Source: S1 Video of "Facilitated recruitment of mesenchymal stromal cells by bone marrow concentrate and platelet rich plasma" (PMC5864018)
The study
The authors isolate mesenchymal stromal cells (MSCs) from the bone marrow of eight horses and use a microfluidic chemotaxis slide to compare how the cells move when exposed to blood- or marrow-derived biologics.

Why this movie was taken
It shows example time-lapse recordings for four biologics, each opposed to a neutral control (NC, stem cell medium with 10% fetal bovine serum). Passage 1 MSCs were seeded in the observation area between two reservoir wells; the biologic is on the left and NC on the right. The caption lists A) bone marrow aspirate, B) bone marrow concentrate, C) leukocyte-low platelet rich plasma, D) leukocyte-high platelet rich plasma. The first and last frames each show a single unlabelled field, so the four parts probably play one after another; where each begins is unsure. Bright field, 4X objective, no fluorescent marker. The paper's imaging was one image every 5 min for 24 h; no clock or scale bar is visible in the two frames seen. The dark vertical bands are not identified in the paper.

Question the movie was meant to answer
How do the MSCs move over time when a biologic is on one side and neutral control on the other, and does this differ between biologics?

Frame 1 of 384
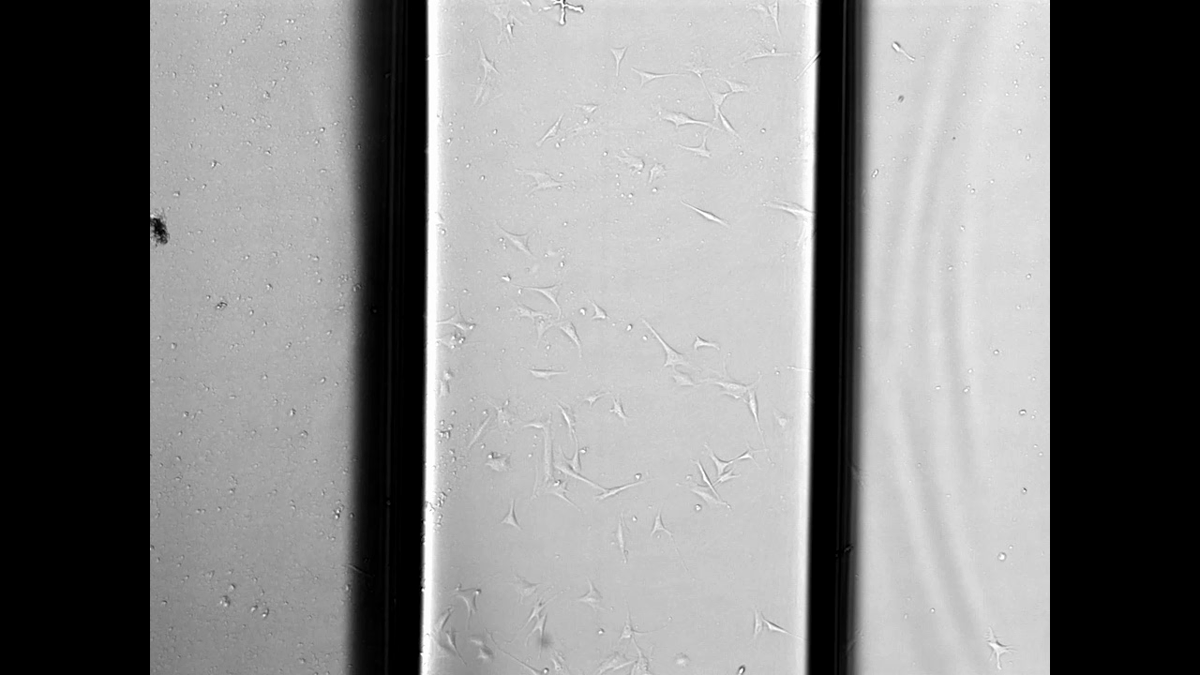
Bone marrow MSCs are adherent stromal cells that crawl. They push out actin-rich lamellipodia, grip the substrate through integrin adhesions, and pull up the rear with myosin contraction. In other studies, platelet- and leukocyte-derived factors such as PDGF and chemokines bind receptors on MSCs and can bias protrusion toward the source (chemotaxis) or simply raise motility in all directions (chemokinesis). Here the biologic on the left and neutral medium on the right should set up a diffusive gradient across the cells between them. The serum in the control could itself support migration, so the test is whether movement gains a direction, not just whether the cells move.

At this point the MSCs are already attached and spread, as their spindle, triangular and branched bodies with thin processes show. They are sparse, with many isolated and others in loose groups touching by their processes, so most have open substrate to crawl into. Their long axes point many ways, giving no sign of a shared polarity, though one frame cannot reveal direction of travel. A few spread cells lie in the control-side compartment. Small round bodies are more numerous on the biologic side and near its border; they are probably blood or marrow cells, platelet clumps or debris.

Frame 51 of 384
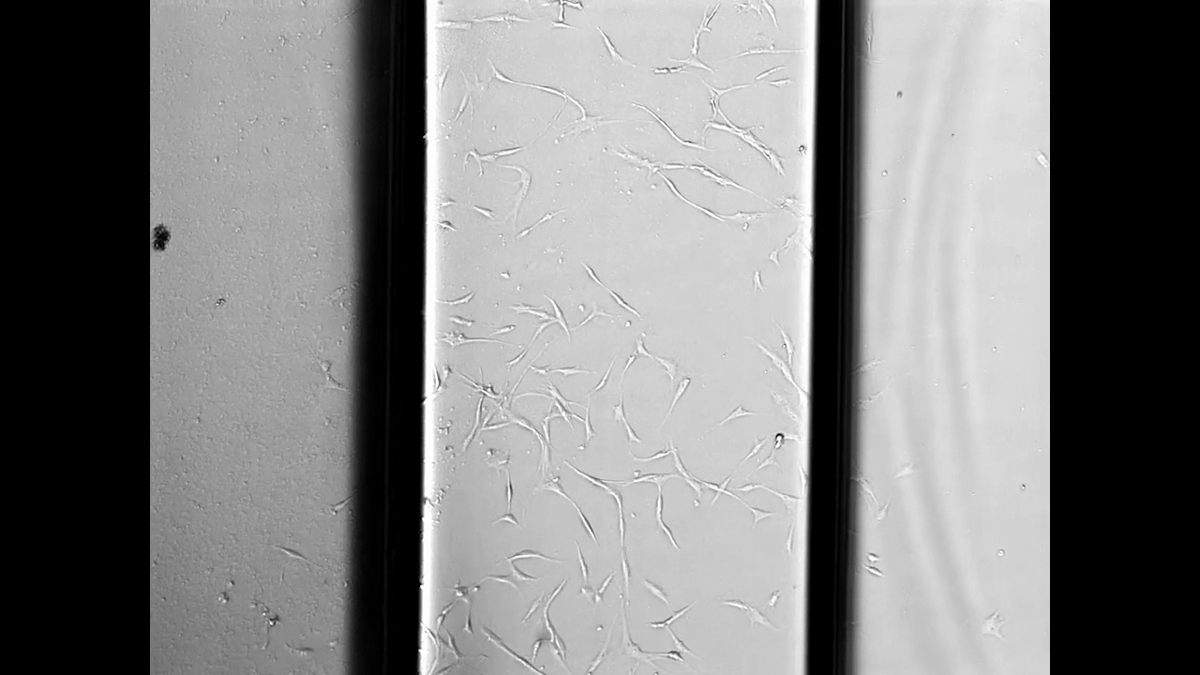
The MSCs have become strongly motile and elongated: the short spindles and triangles are now long, often curved cells with extended tails, as expected when front protrusion outpaces rear retraction. They rearrange continually, linking into end-to-end chains in the lower centre that form and then reshape, so their contacts are loose and do not hold them still.

MSCs also enter the biologic compartment, where no spread cell was evident before. The first slips past the barrier early in the interval, and by the end about half a dozen lie there, with a few more than that on the control side. The cells are thus spreading both ways, which looks more like chemokinesis or random dispersal than clear attraction, though net bias would need tracking.

Division adds to the numbers on both sides. On the control side a spread cell compacts, pinches into a doublet and respreads as two separating cells, and a spindle beside it does the same; on the biologic side a long cell near the border rounds up and is replaced by two or more small cells.

Many small round bodies on the biologic side have gone while its floor has become more granular, perhaps through lysis or settling of blood material.

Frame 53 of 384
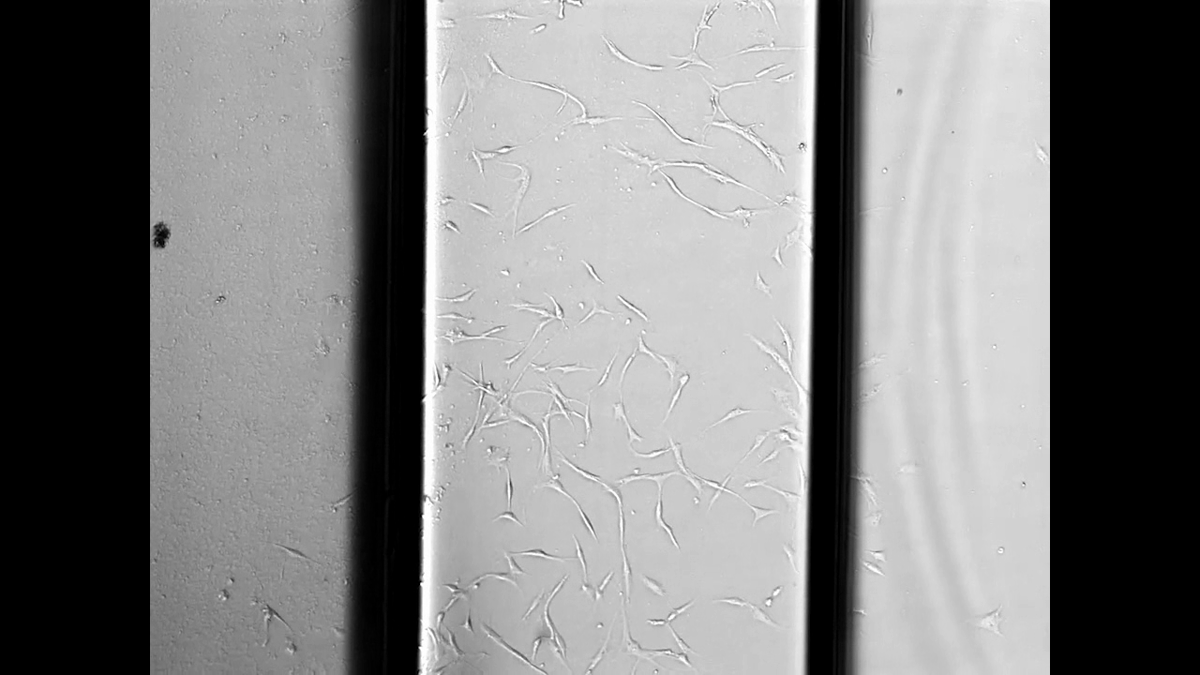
The MSCs keep crawling by remodelling their shape and swapping contacts, while most cells and the main lower-central chain hold position. Only one new image separates the two ends of this interval, so these are single-step changes and their speed cannot be read.

In the upper field, one cell stretches into a long curved process reaching toward a neighbour. Near the bottom, a curved cell straightens and meets another end to end. Mid-field, two spindles that were touching tip to tip part and leave a gap. Such turnover suggests weak, short-lived adhesions, with actin protrusion and myosin-driven retraction.

In the biologic compartment, a branched cell near the border shrinks to a compact form, probably by retracting its processes, while one lower down becomes more elongated. By the control border, a dark, two-lobed rounded cell flattens again, more consistent with a cell respreading, perhaps after mitosis, than with debris leaving. No shared direction emerges, so the picture still favours unbiased motility over chemotaxis.

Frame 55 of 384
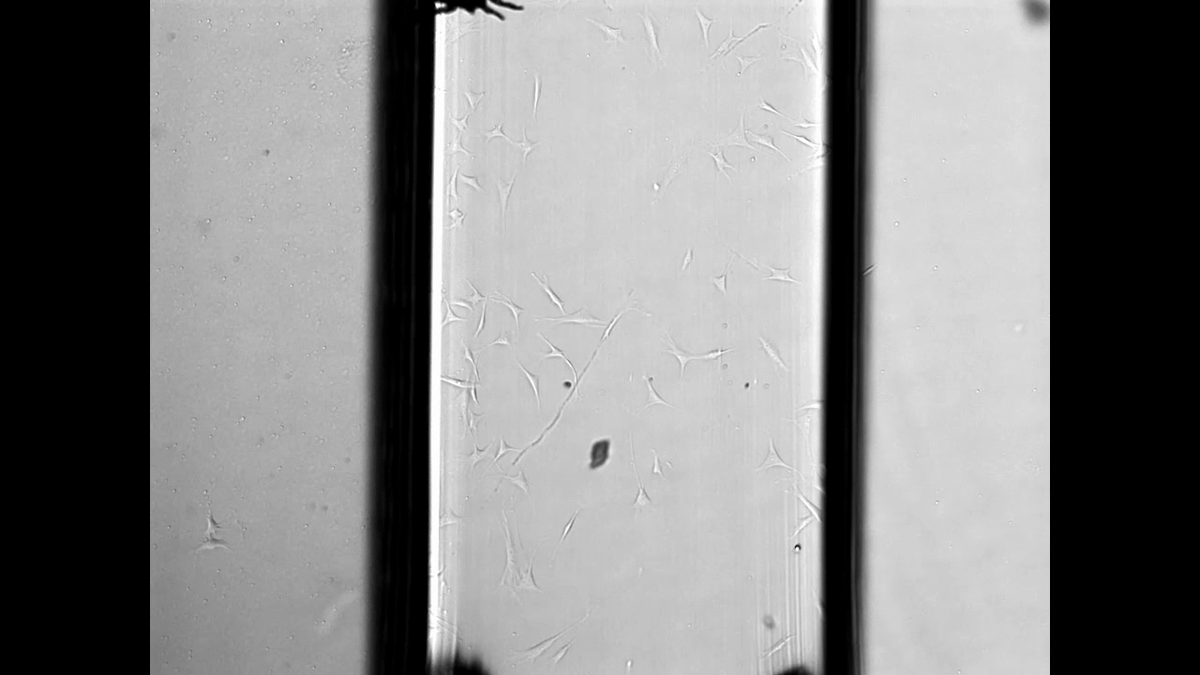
No cell behaviour links these two scenes: an abrupt cut replaces the earlier MSCs with a different population, almost certainly the start of another biologic's recording. The earlier cells' stillness just before the cut is only a repeated image and says nothing about their motility. The new part is probably bone marrow concentrate if the parts follow the caption order, but nothing in the frame confirms that. The tentative reading of unbiased motility therefore belongs to the earlier recording only.

The new MSCs are sparser and mostly short spindles, triangles or stars with several thin points. Such multipolar spreading suggests several protrusions competing, with no dominant front yet. A very long, thin, even strand crosses the mid-field; it is far longer than any cell here and may be a fibre or scratch.

Many cells already line the biologic-side border, and a touching pair lies deep inside that compartment. If this is the recording's start, those positions probably reflect seeding, so they should not be counted as attraction. The biologic compartment holds only scattered small particles, lacking the earlier dense granular layer, which fits a different preparation.

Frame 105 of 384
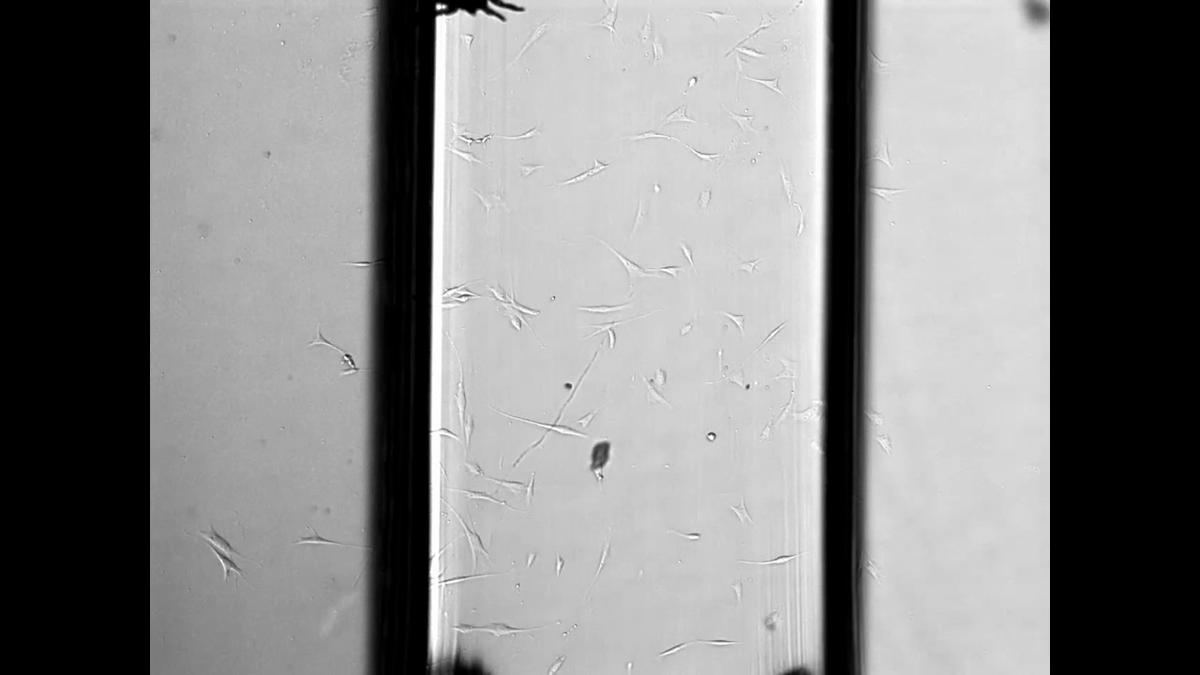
The MSCs are now dispersing out of the observation area on both sides, as many short, multipolar shapes give way to longer cells with one dominant axis. From about a third of the way in, cells appear beside the biologic border; one mid-border cell moves inward, another follows behind it, and lower down a third emerges and stretches a long process into the compartment. Near the upper end, cells show along the edge and then withdraw, so entry is reversible. Several MSCs also emerge along the control border over the same period, in similar numbers. This two-way escape, with cells filling formerly empty mid-field, fits raised or random motility better than chemotaxis, though serum in the control could attract cells too.

The population is also dividing. In the observation area, cells turn into bright round bodies, some pinch into doublets, and slim paired cells follow, as expected when MSCs release adhesions for mitosis and respread. The touching pair deep in the biologic compartment separates early and then lies side by side; no division is seen there.

The long mid-field strand stays fixed while cells crawl across it, so it is more likely a fibre or scratch than a cell.

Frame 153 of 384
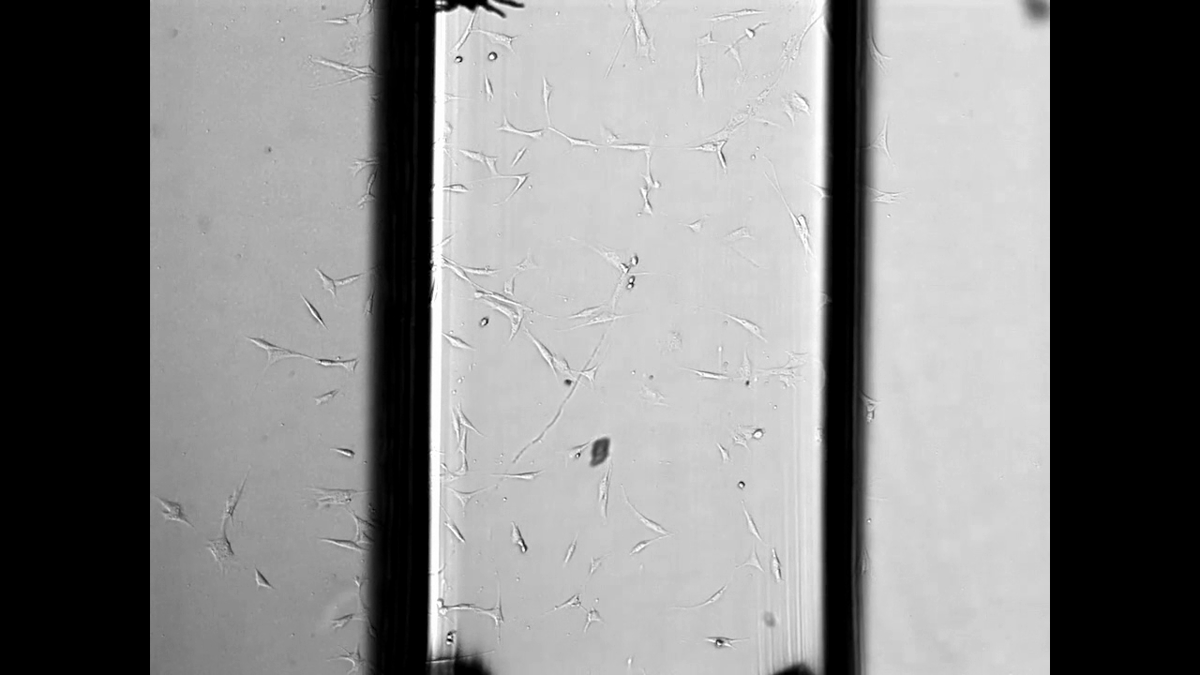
The MSCs are now accumulating on the biologic side more than on the control side. From before midway, cells emerge first near the top edge, then at lower and upper points at nearly the same time, and finally along most of the biologic border, several with processes pointing into the compartment. Its handful of cells becomes roughly twenty, while the control border keeps only a few. Chemotaxis could explain this, probably through growth factors or chemokines stabilising protrusions on the gradient-facing side. Yet the cells were already crowded near that border, and many in the middle still point in all directions, so seeding and chemokinesis remain possible contributors.

Division also adds cells. Deep in the biologic compartment, the neighbouring pair draws together into one rounded mass and then respreads as at least three cells. A spindle nearer the border rounds at about the same time and becomes two, one of which crawls deeper beside that group. In the observation area, several cells turn round and pinch into doublets, including two neighbours mid-field, so proliferation is widespread. Other MSCs link into end-to-end chains running from the biologic border, which may guide movement along neighbours.

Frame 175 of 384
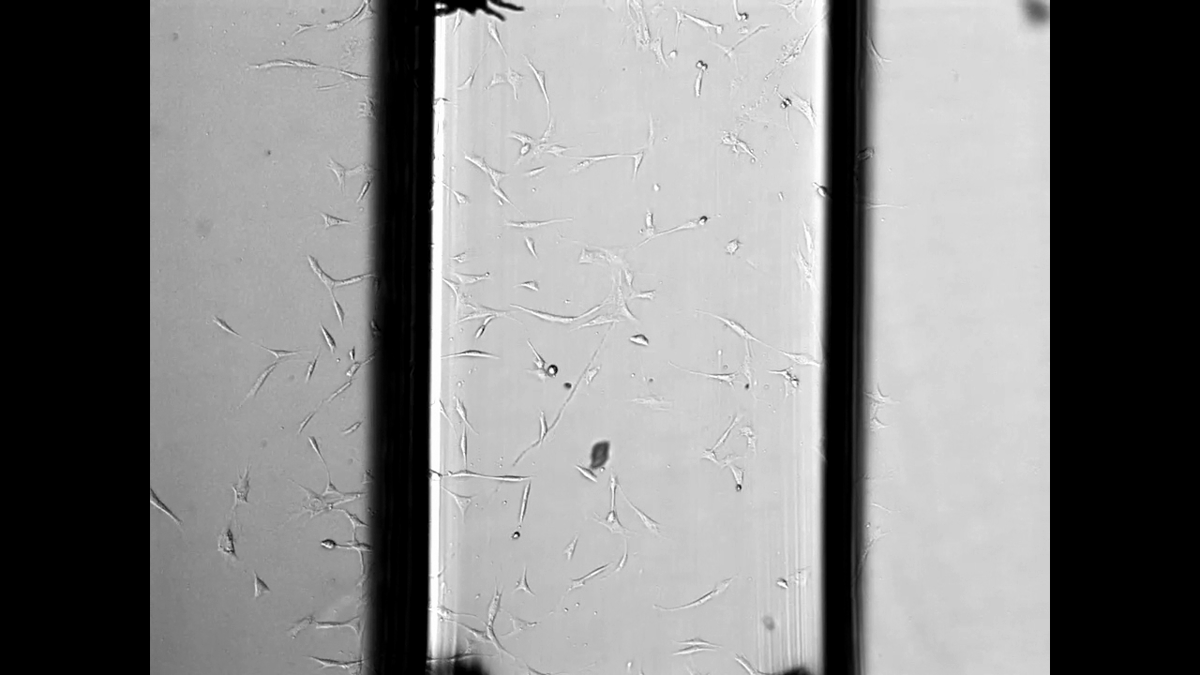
Division, as well as migration, is now building up the MSC population on the biologic side. Near that border, at least four spread cells round up almost together; two become tight doublets, and pairs of short, slim cells then take their places, so at least three divide. This is the expected mitotic sequence: adhesions are released, the cortex stiffens, and the daughters re-adhere. A cell beside the fixed mid-field mark also rounds, then respreads as probably two. Gains in cell number on this side therefore cannot be read simply as arrivals. Growth factors in the biologic could promote division, but rounding also occurs in the observation area.

Movement continues too. Near the top, a cell extends a long process deeper into the biologic compartment, and the outermost cell elongates at the edge of the imaged field. The control border still holds only a few cells, so the asymmetry persists. Mid-field MSCs lack a shared orientation; their upper chain breaks up while another lengthens from the biologic border.

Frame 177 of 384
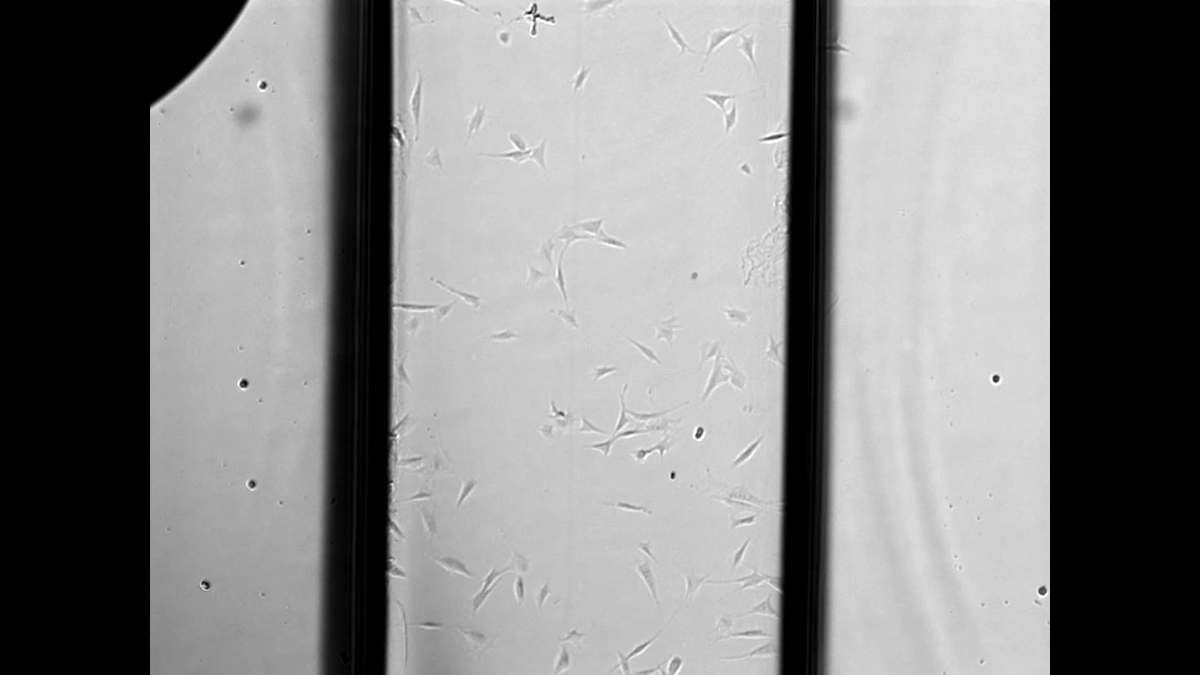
A new MSC population replaces the previous one at another abrupt cut, so no cell behaviour links the two scenes. This is probably leukocyte-low platelet-rich plasma if the parts follow the caption order. The earlier biologic-side accumulation belongs to the previous recording only, with division and uneven seeding still unresolved there.

The new MSCs are attached but mostly short spindles, triangles and small stars, probably early in spreading, before one front dominates. Some touch in loose clusters or a curved mid-field chain, and their axes share no direction. They lie along both borders of the observation area, somewhat denser in its lower half.

No spread MSC is evident in the biologic compartment, and only one or two sit at the control border's far side. This is a fairly even baseline, with one caution: the few round bodies, present in both compartments, may include cells that have not yet spread, so a spread cell appearing away from the border need not have migrated there. A wrinkled patch by the control border is unidentified, perhaps a thin cell sheet or deposited matrix.

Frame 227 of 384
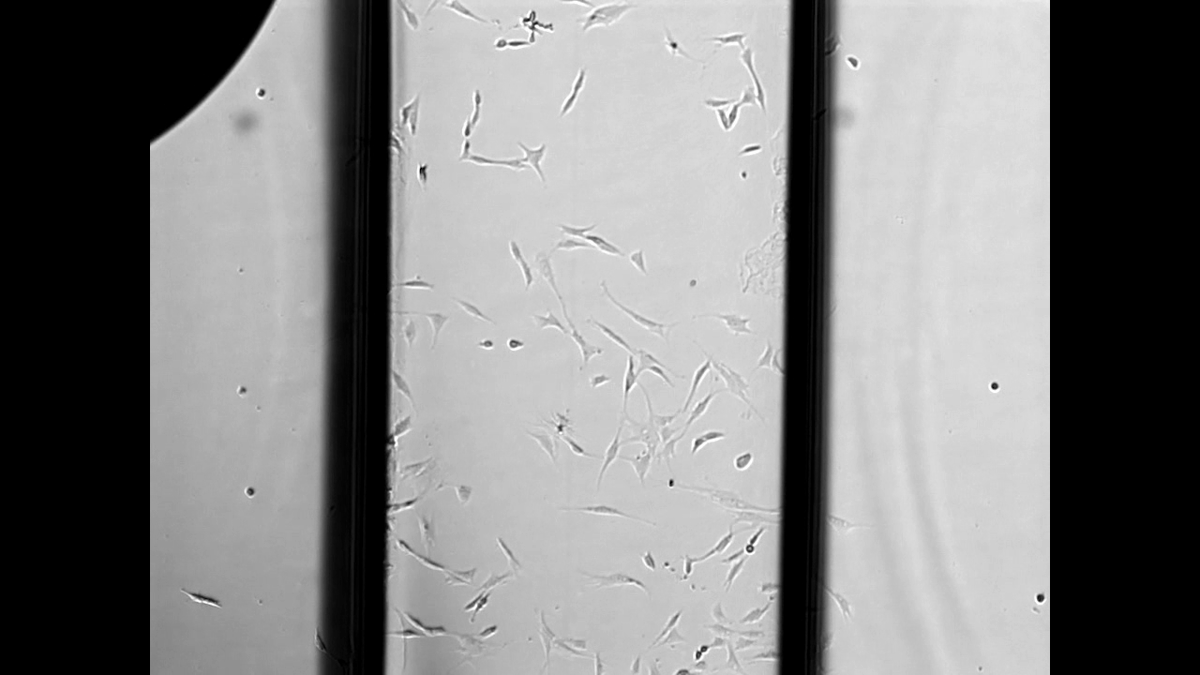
The MSCs are elongating, dividing and dispersing without a clear pull toward the biologic. Many short spindles and stars become longer cells, and those in the lower mid-field link into a loose mesh while the curved chain above partly breaks up. Their axes remain mixed, which fits random or chemokinetic crawling.

A few cells enter the control compartment: the one at its upper border moves inward and later becomes compact, and two thin cells emerge lower down. On the biologic side, only one cell appears at the border, near the bottom. The isolated spindle deeper in that compartment did not migrate there; a round body already present flattens late in the interval, probably a delayed-spreading MSC, and should not be counted as an arrival.

Beside the upper biologic border, a long spindle is replaced early by two stacked round cells that respread, probably daughters. A neighbour rounds for longer and re-elongates without a visible split, so rounding alone does not prove mitosis.

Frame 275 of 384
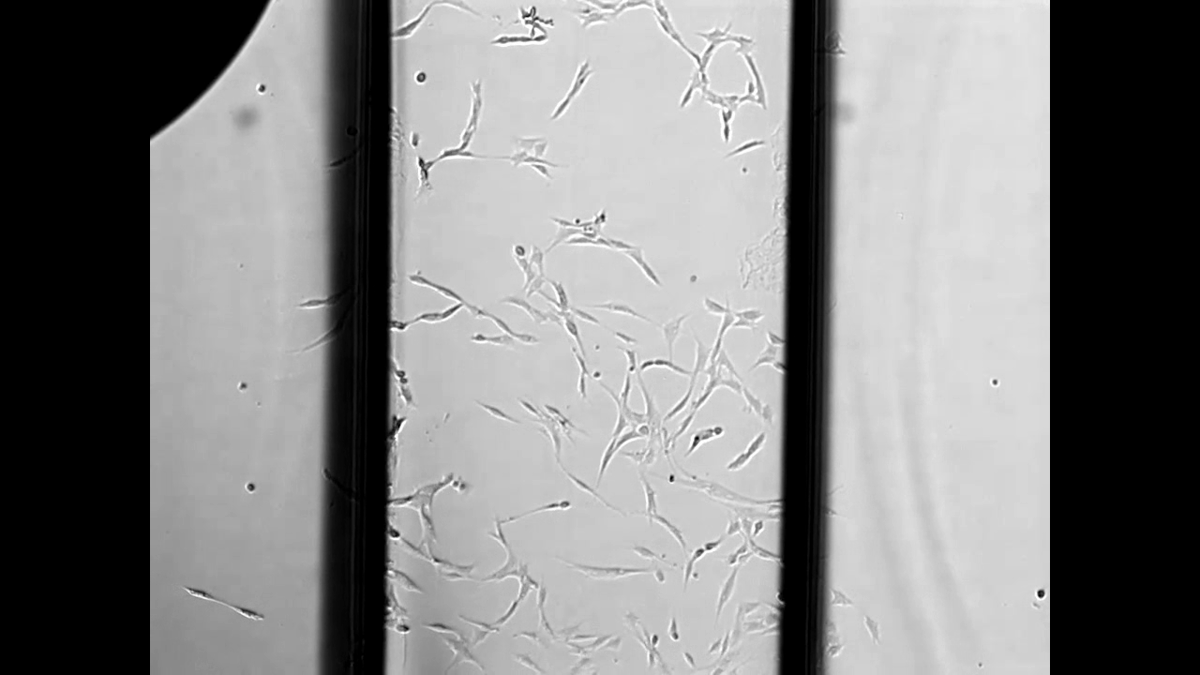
The MSCs are now organising into a branching network while still dividing. Spindles join end to end: the upper cluster near the control border closes into a ring about midway and then holds, and long chains form beside the biologic border. Contacts that persist while cells elongate suggest adhesion with tension pulling chains taut, probably helped by rising density.

Several cells enter the biologic side. Two emerge together mid-border just before midway, extending long processes into the compartment, then advance little; others appear above and, late, below. Control-side entry continues near the bottom. Farther up, a cell there splits into two, and the inner one rounds, elongates and then returns to the border, so movement away from the biologic can reverse. The biologic side has caught up, yet these few, slow entries are weak evidence for chemotaxis.

Beside the biologic border, a compact cell rounds early and is replaced by two small cells, probably daughters; at the control border a doublet separates into two, and an upper mid-field spindle later becomes two compact cells that re-elongate. The isolated biologic-side cell stretches into two thick ends joined by a thin bridge, either one cell or two daughters.

